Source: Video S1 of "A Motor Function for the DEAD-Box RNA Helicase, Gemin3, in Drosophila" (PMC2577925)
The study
The authors identify the Drosophila version of Gemin3, a DEAD-box RNA helicase that in vertebrates belongs to the SMN complex (SMN is the protein deficient in spinal muscular atrophy), and use mutants and transgenes to ask what it does in the living fly.

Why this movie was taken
It accompanies the tests of larval movement. Two panels are shown side by side, each with one third-instar Drosophila larva: left, wild-type (the paper's wild-type control stock is y w); right, gmn3R/gmn3W, carrying two different transposon insertions at the gemin3 gene, one on each chromosome copy. These are ordinary colour images of whole larvae, with no fluorescent marker. In the paper's mobility assay, age-matched larvae were placed singly on a 0.7% agar plate and forward body wall contractions were counted for 1 minute; it is not stated that this clip is from that assay. Frame interval, playback speed and scale are not given.

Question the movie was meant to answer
How do third-instar larvae of the two genotypes move, and does their locomotion differ?

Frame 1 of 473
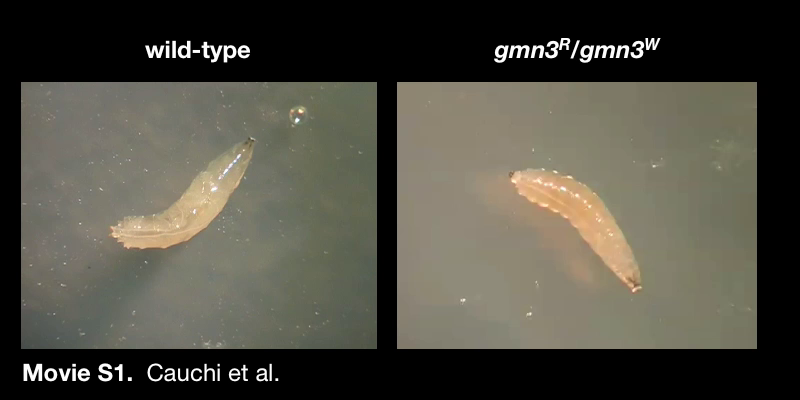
Each larva crawls by using its body wall as a segmented hydrostatic skeleton. In Drosophila generally, central circuits in the nerve cord drive motor neurons segment by segment, and glutamatergic neuromuscular junctions make the body wall muscles contract in a wave that runs from tail to head during forward crawling. Ventral denticle belts grip the agar and the mouth hooks anchor the head, so each wave becomes one stride.

The experiment asks whether disrupting *gemin3* impairs this output. In vertebrates, Gemin3 works with SMN in assembling the spliceosomal snRNPs needed for RNA processing, so its loss could weaken neurons, synapses, muscle or general growth; whole-animal crawling alone cannot separate these.

The wild-type larva extends its narrow front end, tipped by dark mouthparts, while its tail segments are crinkled and bunched around the paired tracheal trunks. This fits a stride in progress, but its body is also curved, so it may be turning. The *gmn3R/gmn3W* larva lies in a smooth arc with bulging segment borders; its more tapered, dark-tipped end is probably the head. It has reached a substantial size and holds its body shape, so it is not simply collapsed. One frame shows posture only, and neither larva's movement can be judged yet.

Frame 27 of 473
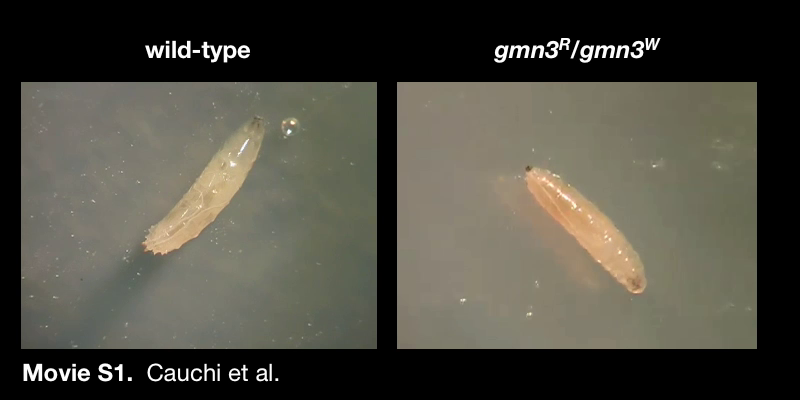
The wild-type larva completes roughly one forward stride. Its tail is drawn toward the head and the curved body straightens, while the head pushes ahead by about a fifth of a body length. Most of this is over by frame 18; the slight retreat afterward matches a shift of the background. This sequence fits a tail-to-head wave of segmental muscle contraction, with the hydrostatic pressure of the body fluid helping extend the front.

The *gmn3R/gmn3W* larva is also sending a contraction wave forward, so its motor circuits and muscles still work in sequence. Its tail is pulled in by about 5% of a body length by frame 10 and then stops, while segments further forward shift one after another: the rear third by about frame 6, and those near the front quarter by about frame 24. The arc straightens on the way. As the wave nears the tapered end, that end becomes blunter and its dark mouthparts retract, which supports the choice of head. The head itself has not yet advanced, so the stride is unfinished. One slow wave cannot establish a locomotor defect.

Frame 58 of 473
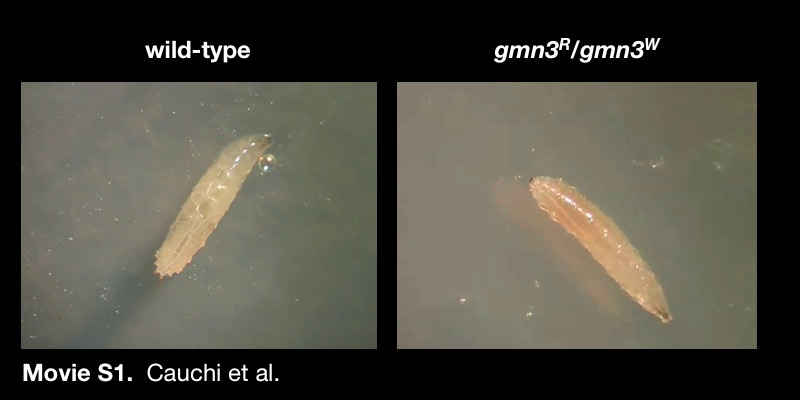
The wild-type larva completes a second forward stride and lets its wave run on inside. Measured against the agar, because the field itself shifts, tail and head advance almost together, by about a fifth of a body length, mostly between frames 29 and 40. The head is blunt at first, then extends with exposed mouthparts and bends slightly. To frame 58 both ends hardly move, but the body is not at rest: the folds along its sides shift forward from the middle to the front segments, as the contraction wave passes between two held ends.

The *gmn3R/gmn3W* larva finishes its first stride. The wave seen earlier has reached the front, where the head is rounded with its mouthparts drawn in, as expected if the front segments are contracted and the mouth hooks have let go. The head then pushes out by nearly a fifth of a body length between frames 37 and 49, tapering as the mouthparts protrude, and stretches a little further by frame 58 as the tail begins to follow. The earlier shortening was therefore the start of this stride. The long delay between tail pull and head thrust is the travel time of the wave, which looks slow, though one stride cannot prove a defect.

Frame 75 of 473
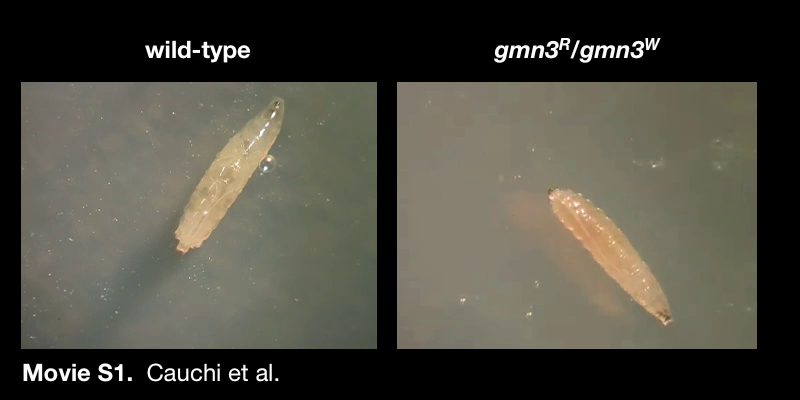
The wild-type larva makes a third forward advance, again moving both ends almost together. Its bent head straightens into a new heading and ends about 15% of a body length further on, passing the bubble, which stays put. The tail starts gently at about the same time and speeds up with it, ending narrowed and tucked. In other work on *Drosophila* crawling, head and tail move together in a piston phase, which alternates with a wave phase that travels along the segments (PMC9199175); that probably applies here.

The *gmn3R/gmn3W* larva starts a new contraction wave. It draws its tail in by about 13% of a body length while the head stays in place, probably anchored by the mouth hooks, so its body shortens and bunches behind. Its posterior muscles are contracting, but unlike in the wild-type larva the tail moves well after the head has finished its thrust. The piston step is thus split into two parts. This could mean slow or weakly coupled waves, though panel speeds may differ and ordinary hesitation is still possible.

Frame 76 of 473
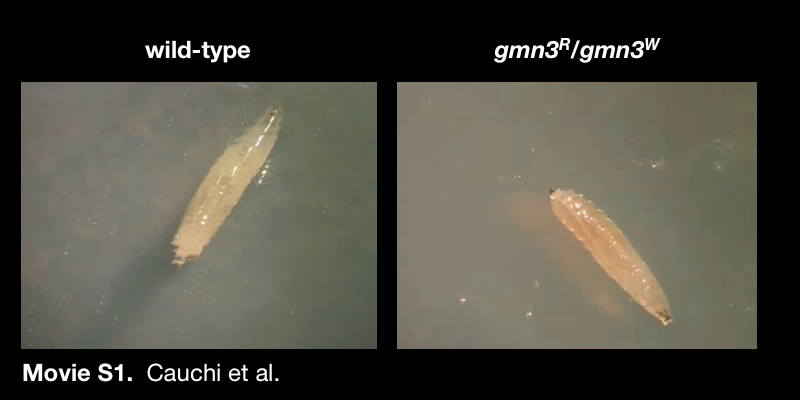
Neither larva takes a resolvable stride in this single-frame step. The wild-type larva, its nearby bubble and the agar specks all shift backward along the crawling direction, and the specks smear into streaks, so the plate or camera moved and this is not backward crawling. Against the bubble, its tail keeps its place. Its head may gain a few percent of a body length, which would fit the front segments still relaxing and lengthening at the end of the third advance, but the smear is just as large. Its gut and tracheae fade from view in the same blur, so that tells us nothing about muscle or internal organs.

The *gmn3R/gmn3W* larva holds its shortened posture, with both ends in place, so its tail-first contraction has not yet produced a head advance. One frame is too brief to tell a stalled wave from a normal gap within a stride, and the comparison between genotypes stays open.

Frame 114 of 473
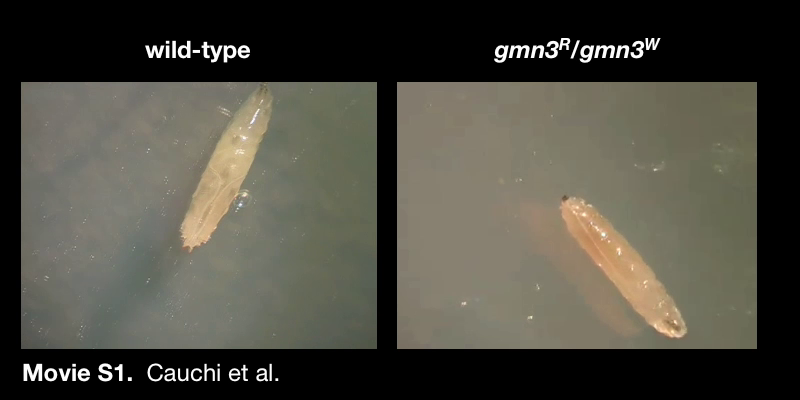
The wild-type larva makes a fourth forward stride, and its contraction cycle is compact. Its head rounds up by frame 95, as expected if the mouth hooks have let go and the front segments have shortened. Tail and head then advance nearly together, the head tapering by frame 101, and both ends finish about a quarter of a body length ahead of where they were at frame 85. Folds along the sides shift forward afterward, so the wall wave follows while the ends are held.

The *gmn3R/gmn3W* larva lets its second wave travel the length of its body. The tail stops by about frame 84. The moving segments lie at mid-body near frame 89 and about 70% of the way to the head near frame 96, while both ends stay still. The head then rounds up with its mouthparts retracted, holds until after frame 101, and has advanced about a tenth of a body length by frame 114, still blunt. The larva is therefore not pausing: its wave is in transit. This is the second long tail-to-head delay, and it favours slow propagation over chance hesitation, if the panels share a playback speed. Sluggish central circuits, weak synapses or muscle, or poor sensory feedback could each cause it; in other work, silencing sensory feedback neurons slows the wave (PMC3247229).

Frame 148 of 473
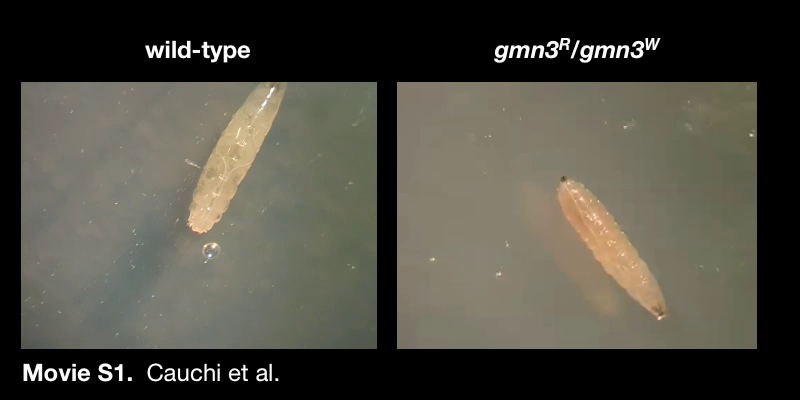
The wild-type larva keeps its contraction cycle running, completing a fifth stride and starting a sixth. Relative to the bubble, its tail is drawn in while the head is still blunt at frame 120, and by frame 125 the head has tapered about a fifth of a body length further on. The ends then hold while the wall wave runs forward, and the tail moves on again past the bubble by frame 148; the head reaches the field edge, so that extension can't be fully followed.

The *gmn3R/gmn3W* larva finishes its head thrust, mostly by frame 120, and reaches the field edge until about frame 135. Its tail starts to creep in almost at once, speeds up near frame 136 and gains about a fifth of a body length by frame 148, when the moving segments already lie near mid-body. The next wave thus follows its head thrust within about 20 frames.

Its two completed strides are each a little under a quarter of a body length, similar to wild-type, but came about 70 frames apart versus about 25. The difference lies mainly in the length of the cycle, if playback speeds match, and much of that cycle is spent with a wave slowly crossing the body. Muscle can still produce near-normal displacement; one larva per genotype remains limited evidence.

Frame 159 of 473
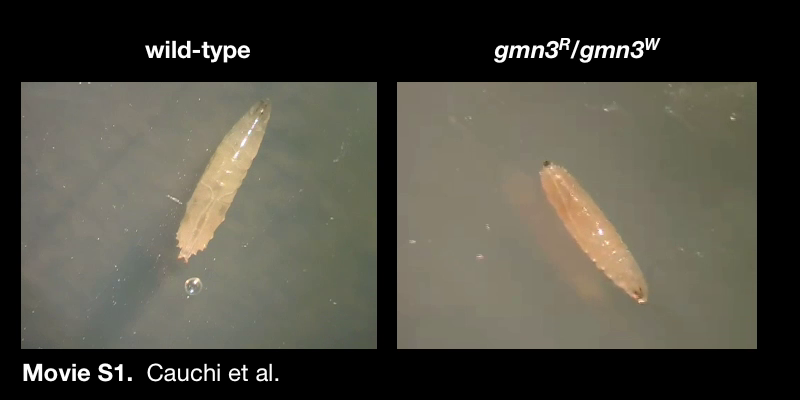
The wild-type larva is finishing its sixth stride. Its ends gain only a few percent of a body length against the bubble, and its apparent backward slide is a shift of the field. The head comes back into view already tapered, with mouthparts exposed, so the front had extended by about frame 152. At the tail, the blunt end narrows by then and the spiracle-bearing tip protrudes behind segments with sharply folded borders. The terminal segment has probably relaxed, and folds along the sides shift forward through the middle of the body by frame 159, so the contraction wave is still running between the held ends. By frame 159 the head is slightly blunter, perhaps starting to retract.

The *gmn3R/gmn3W* larva keeps its head and tail in place, and its apparent advance matches the agar specks, but its third wave is moving inside. The bulging segment borders shift forward from mid-body near frame 150 and are approaching the front third by frame 159. Its stillness at the ends is therefore not rest: segments contract and are carried forward one after another, and a head thrust can only come once this slow wave arrives.

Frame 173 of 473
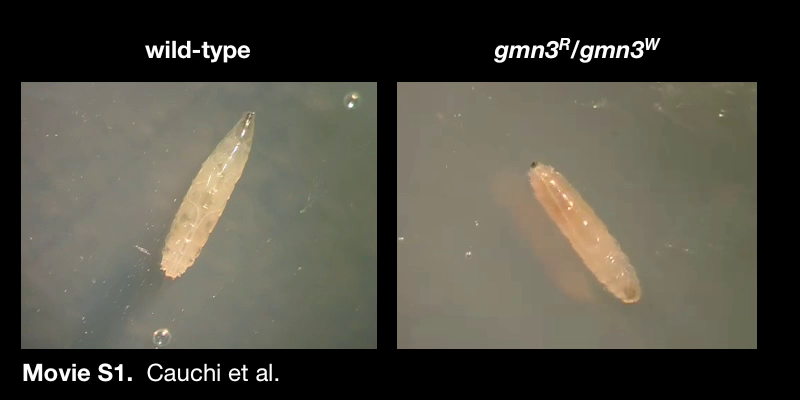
The wild-type larva makes a seventh forward advance, keeping its rhythm of roughly one stride per 24 frames. Both ends move together: against the bubble, tail and head creep forward until about frame 168, then speed up and finish nearly a quarter of a body length ahead, with body length almost unchanged. The head blunts slightly before it tapers and shows its mouthparts at frame 173, while the protruding tail tip is tucked back in and the tracheae bend in the middle of the body. Like the third advance, this fits a piston-like shift with the segmental wave following along the body wall.

The *gmn3R/gmn3W* larva brings its third contraction wave to the head. The moving segments pass about 70% of the way along the body near frame 163, while the black-tipped tail keeps its place. By frame 173 the tapered head has become broad and round and its dark mouthpart skeleton has drawn inward, as expected when the front segments shorten and the mouth hooks release. The same rounding preceded its earlier thrusts, so it is now set to thrust again. The wave has needed nearly 40 frames since the tail pull to get this far, which points to slow propagation.

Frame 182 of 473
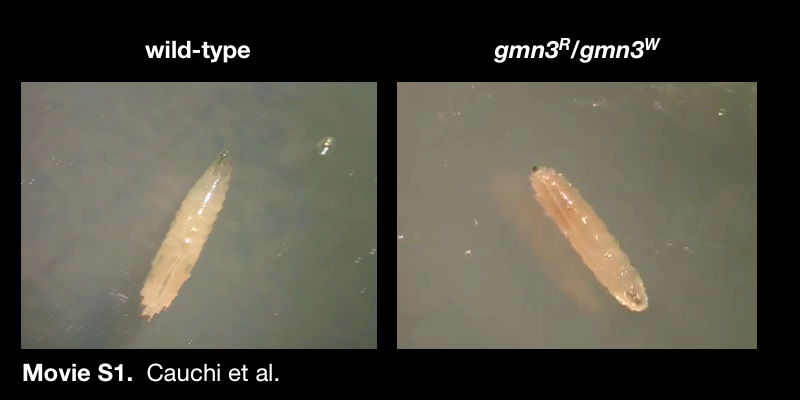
The wild-type larva is letting its seventh contraction wave run through the body after both ends have already moved. Its apparent backward slide matches the drifting bubble; against the bubble, head and tail gain only a few percent of a body length. The bent tracheae straighten in the rear while sharp segment folds become clearer along the middle and shift forward, so the posterior segments have probably relaxed and lengthened as those ahead shorten. This supports the earlier reading of a piston-like shift followed by a wave along the wall. The tail tip protrudes by frame 177, as in the previous stride, and the mouthparts stay exposed, consistent with a held front end.

The *gmn3R/gmn3W* larva begins its third head thrust. Against steady agar specks the rounded head moves forward by about 7% of a body length, mostly after frame 177, and its front segments spread, while the black-tipped tail hardly moves, so the body lengthens. The wave that left the tail near frame 136 has therefore arrived, after more than 40 frames. Fluid displaced by contracted segments behind probably pushes the relaxing front outward.

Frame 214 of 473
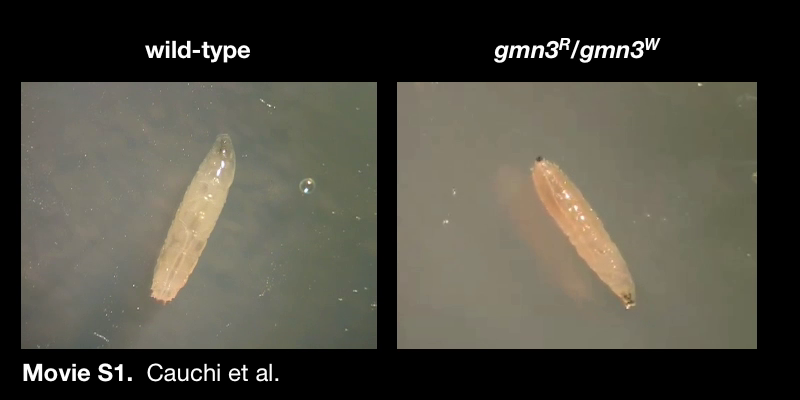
The wild-type larva keeps its rhythm, with an eighth stride and a ninth starting. Measured against the bubble, both ends move about a quarter of a body length, mostly between frames 187 and 198, and the tracheae and gut contents seen through the cuticle move with them along the whole length. The folds of the body wall lag behind: they shift in order from tail to front over the next 20 frames or so. This is the piston step followed by the wall wave. The tail tip re-extends as the terminal segments probably relax, and by frame 214 it tucks again as the next stride starts.

The *gmn3R/gmn3W* larva completes a forward stride. Its head thrusts out by about 10% of a body length to frame 187, tapering around its mouthparts; the black-tipped tail, where the pale tracheal trunks converge and which probably carries the spiracles, then follows by nearly a fifth by about frame 205. The tail starts within about 10 frames of the thrust, so a new wave is launched promptly. By frame 214 that wave is still only approaching mid-body. The split between head and tail shows its piston step is drawn out, and the wave behind it is slow.

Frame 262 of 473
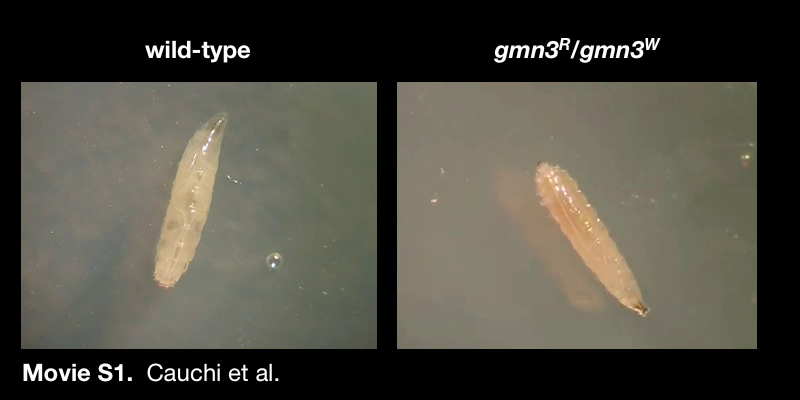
The wild-type larva keeps cycling its contraction waves, finishing its ninth stride by frame 222, making a tenth mostly between frames 230 and 246, and advancing through an eleventh by frame 262. Against the bubble it gains nearly 60% of a body length. Its tail tip protrudes between advances and tucks in with them, and its head finishes bent slightly onto a new heading.

The *gmn3R/gmn3W* larva carries one wave forward and turns it into a thrust. The ends stay still to about frame 235, but the moving segments pass mid-body near frame 217 and reach the front fifth near frame 230. The head then rounds up with retracted mouthparts, and between frames 246 and 254 it thrusts out by about a sixth of a body length, tapering again. The tail follows, bunching by frame 262 as the next wave starts about 10 frames later.

Its thrusts near frames 40, 116, 184 and 252 come at a steady 68–76 frames, against about 23 for wild-type, if playback speeds match. The wave took almost 60 frames from tail to head, whereas wild-type waves cross in about 20. The slow rhythm therefore comes largely from slow spread along the body, whether in motor circuits, synapses or muscle.

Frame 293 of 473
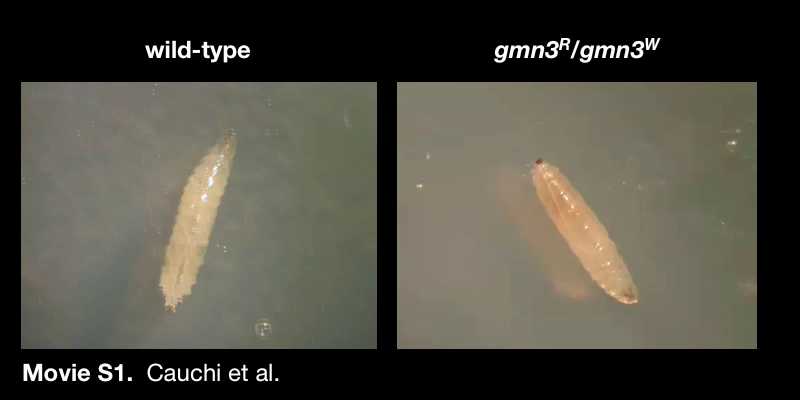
The wild-type larva keeps its rhythm with a twelfth stride, again a fast shift followed by a wave along the wall. Against the bubble it hardly moves between frames 266 and 277. The tail tip then tucks in and both ends jump forward together, mostly by frame 283, gaining about a quarter of a body length. The tip re-extends by frame 288, and at frame 293 sharp folds run along the middle and front segments, so the contraction wave is probably still travelling forward behind the extended head.

The *gmn3R/gmn3W* larva completes the tail part of its stride and carries the new wave forward. Its black-tipped tail is drawn in by about 8% of a body length by frame 272 and then stops. The moving segments pass mid-body near frame 282 and lie about 70% of the way to the head near frame 289, as the head, still in place, rounds up and its mouthparts sink inward by frame 293. This interval, in which the ends stay put for some 20 frames, is taken up by wave travel, so it gives no sign that the larva is slow to start a wave.

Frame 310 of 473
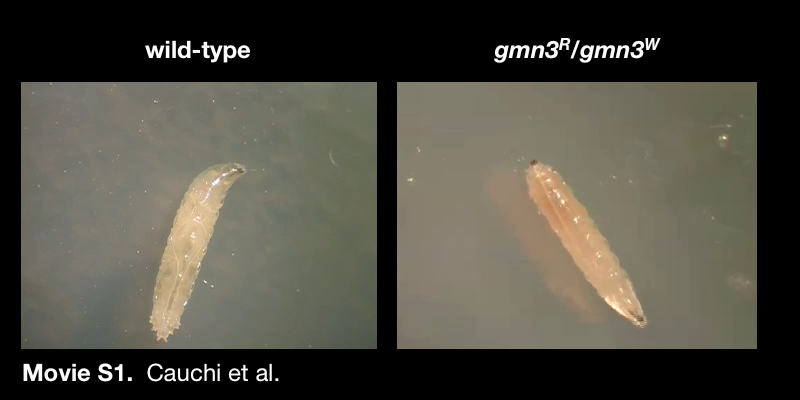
The wild-type larva breaks its stride rhythm to turn. Against nearby specks, its tail and body hardly advance, and the apparent backward slide is field drift. From about frame 304 its head swings sideways by roughly 15% of a body length, mouthparts exposed. The front segments are probably contracting harder on the inner side of the bend; asymmetric anterior contraction also drives head sweeps in other work (PMC3156121). Its tracheae straighten and the folds soften, so the twelfth wave has probably finished. The tail starts to creep only at the end, so the next stride is late, showing that steering can also lengthen the interval.

The *gmn3R/gmn3W* larva launches another thrust as its fifth wave arrives. The head is rounded with mouthparts retracted by about frame 298, then, mostly after frame 304, extends to about 17% of a body length ahead of its earlier place and tapers around the mouthpart skeleton. The black-tipped tail follows only about 4%, so the body lengthens. This comes about 56 frames after the last thrust and about 45 after the tail pull that began the wave: slow, but rhythmic and complete.

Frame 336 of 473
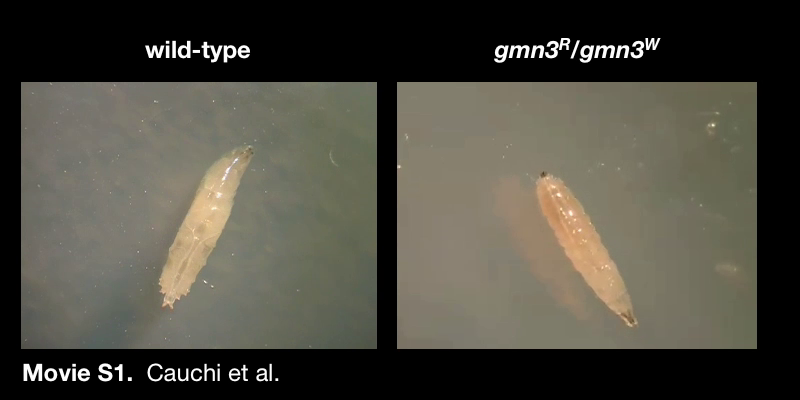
The wild-type larva completes its turn and sends a thirteenth contraction wave through the body. Its bent head first straightens and stretches onto the new heading until about frame 319, then holds, probably anchored by the mouth hooks. The tail is then pulled in, mostly between frames 319 and 327, by about 15% of a body length. Afterward the tail tip re-extends, and the tracheal bends and the bulkier, shortened region shift toward the head, as expected for a forward-travelling segmental wave. This wave comes about 40 frames after the last, so steering lengthened the interval. Head and tail movements separate here too, so such separation isn't specific to the mutant.

The *gmn3R/gmn3W* larva finishes its thrust by frame 314, then draws its black-tipped tail forward by about 18% of a body length through frame 332, more slowly than wild-type. A new wave has begun with this pull, fastest near frame 319, and by frame 336 it is approaching mid-body. The head meanwhile extends again by about 4% between frames 330 and 336 and the mouthparts protrude. A similar second, smaller extension followed its earlier thrusts, near frames 57 and 200, so this looks like the mouth hooks reaching for a new hold, not an extra stride.

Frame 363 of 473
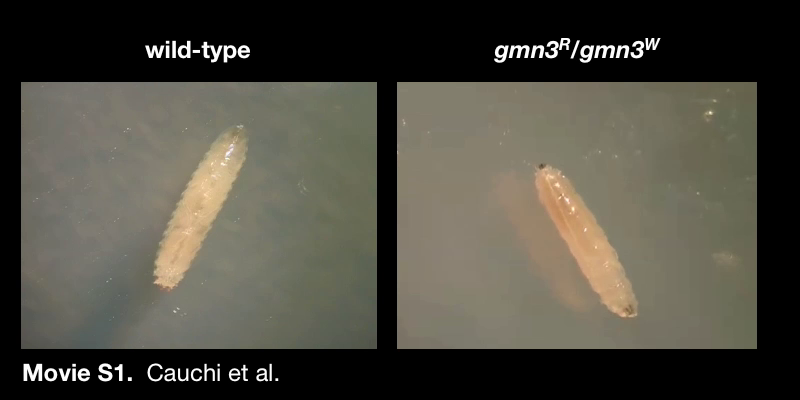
The wild-type larva returns to regular forward crawling, sending a fourteenth stride straight along its new heading. Measured against the nearby agar specks, head and tail advance almost together, by about a fifth of a body length, mostly by frame 349. The tracheae bend mid-body, then the tail tip re-extends by frame 354, probably as the terminal segments relax. By frame 363 the tip tucks in and moves forward again, the head blunts and the side folds sharpen, so a fifteenth stride is probably starting about 25 frames after the last. The longer interval during the turn was therefore temporary.

The *gmn3R/gmn3W* larva moves neither end against the agar specks, but its sixth wave crosses the front half of the body. The moving segments lie at mid-body near frame 342, about 70% of the way to the head near frame 350 and close behind the head by about frame 358. Its mouthparts stay extended to about frame 349, probably anchoring the front, then retract as the head rounds up when the wave reaches it. Similar rounding preceded earlier thrusts, so it may be preparing another. More than 40 frames have passed since the tail pull, so the delay again lies in the spread of the wave.

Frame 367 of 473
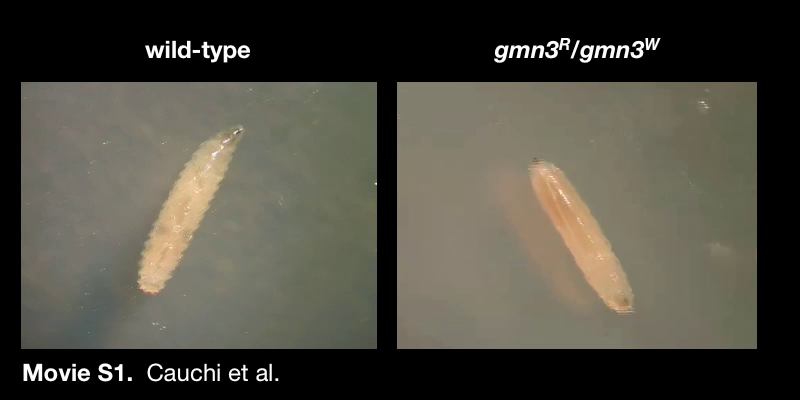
The wild-type larva is carrying out the head-extension phase of its fifteenth stride, confirming the start suspected at frame 363. Both ends appear to slip backward, but the agar specks drift further. Relative to them, the head gains about 13% of a body length and the tail about 6%, so the body lengthens slightly. The head, blunt at frame 363, tapers over the next two or three frames as the dark mouthparts emerge. The front segments are probably relaxing and being pushed out by body-fluid pressure, while the tail is still being drawn in behind. The stride is incomplete, but it keeps the interval near 25 frames.

The *gmn3R/gmn3W* larva stays in its rounded, mouthparts-retracted posture. Its only clear displacement, in the last frame, is shared by the agar specks and accompanied by smearing, so the plate or camera moved. Four frames are too few to show whether this posture will lead to a thrust.

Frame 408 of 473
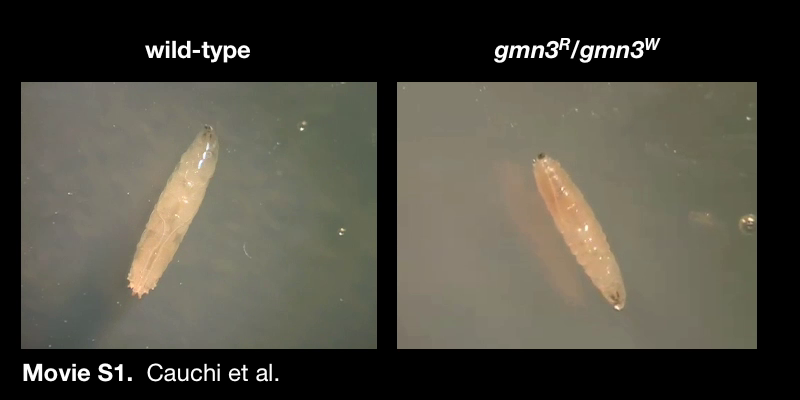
The wild-type larva finishes its fifteenth stride by about frame 374 and sends a sixteenth contraction wave through its body. Measured against the arc-shaped agar mark, its tail is already moving while the head is blunt at frame 387. Both ends then surge to about frame 394, gaining 15–20% of a body length. The tail tip re-extends by frame 401 as its terminal segments probably relax. By frame 408 the tail is creeping forward again, about 20 frames later.

The *gmn3R/gmn3W* larva turns its rounded posture into a full stride. Its head advances about 14% of a body length between frames 370 and 382 and tapers around its mouthparts. The black-tipped tail follows by about the same amount through frame 398, fastest near frame 385, only some 8 frames after the thrust. That pull starts the next wave, which reaches mid-body near frame 406 while both ends hold still. The thrust comes about 70 frames after the last, and nearly 60 after the tail pull that began its wave. A new wave thus starts promptly but takes most of the cycle to travel, so slow spread is more likely than reluctance to start or outright muscle failure, if the panels share a playback speed.

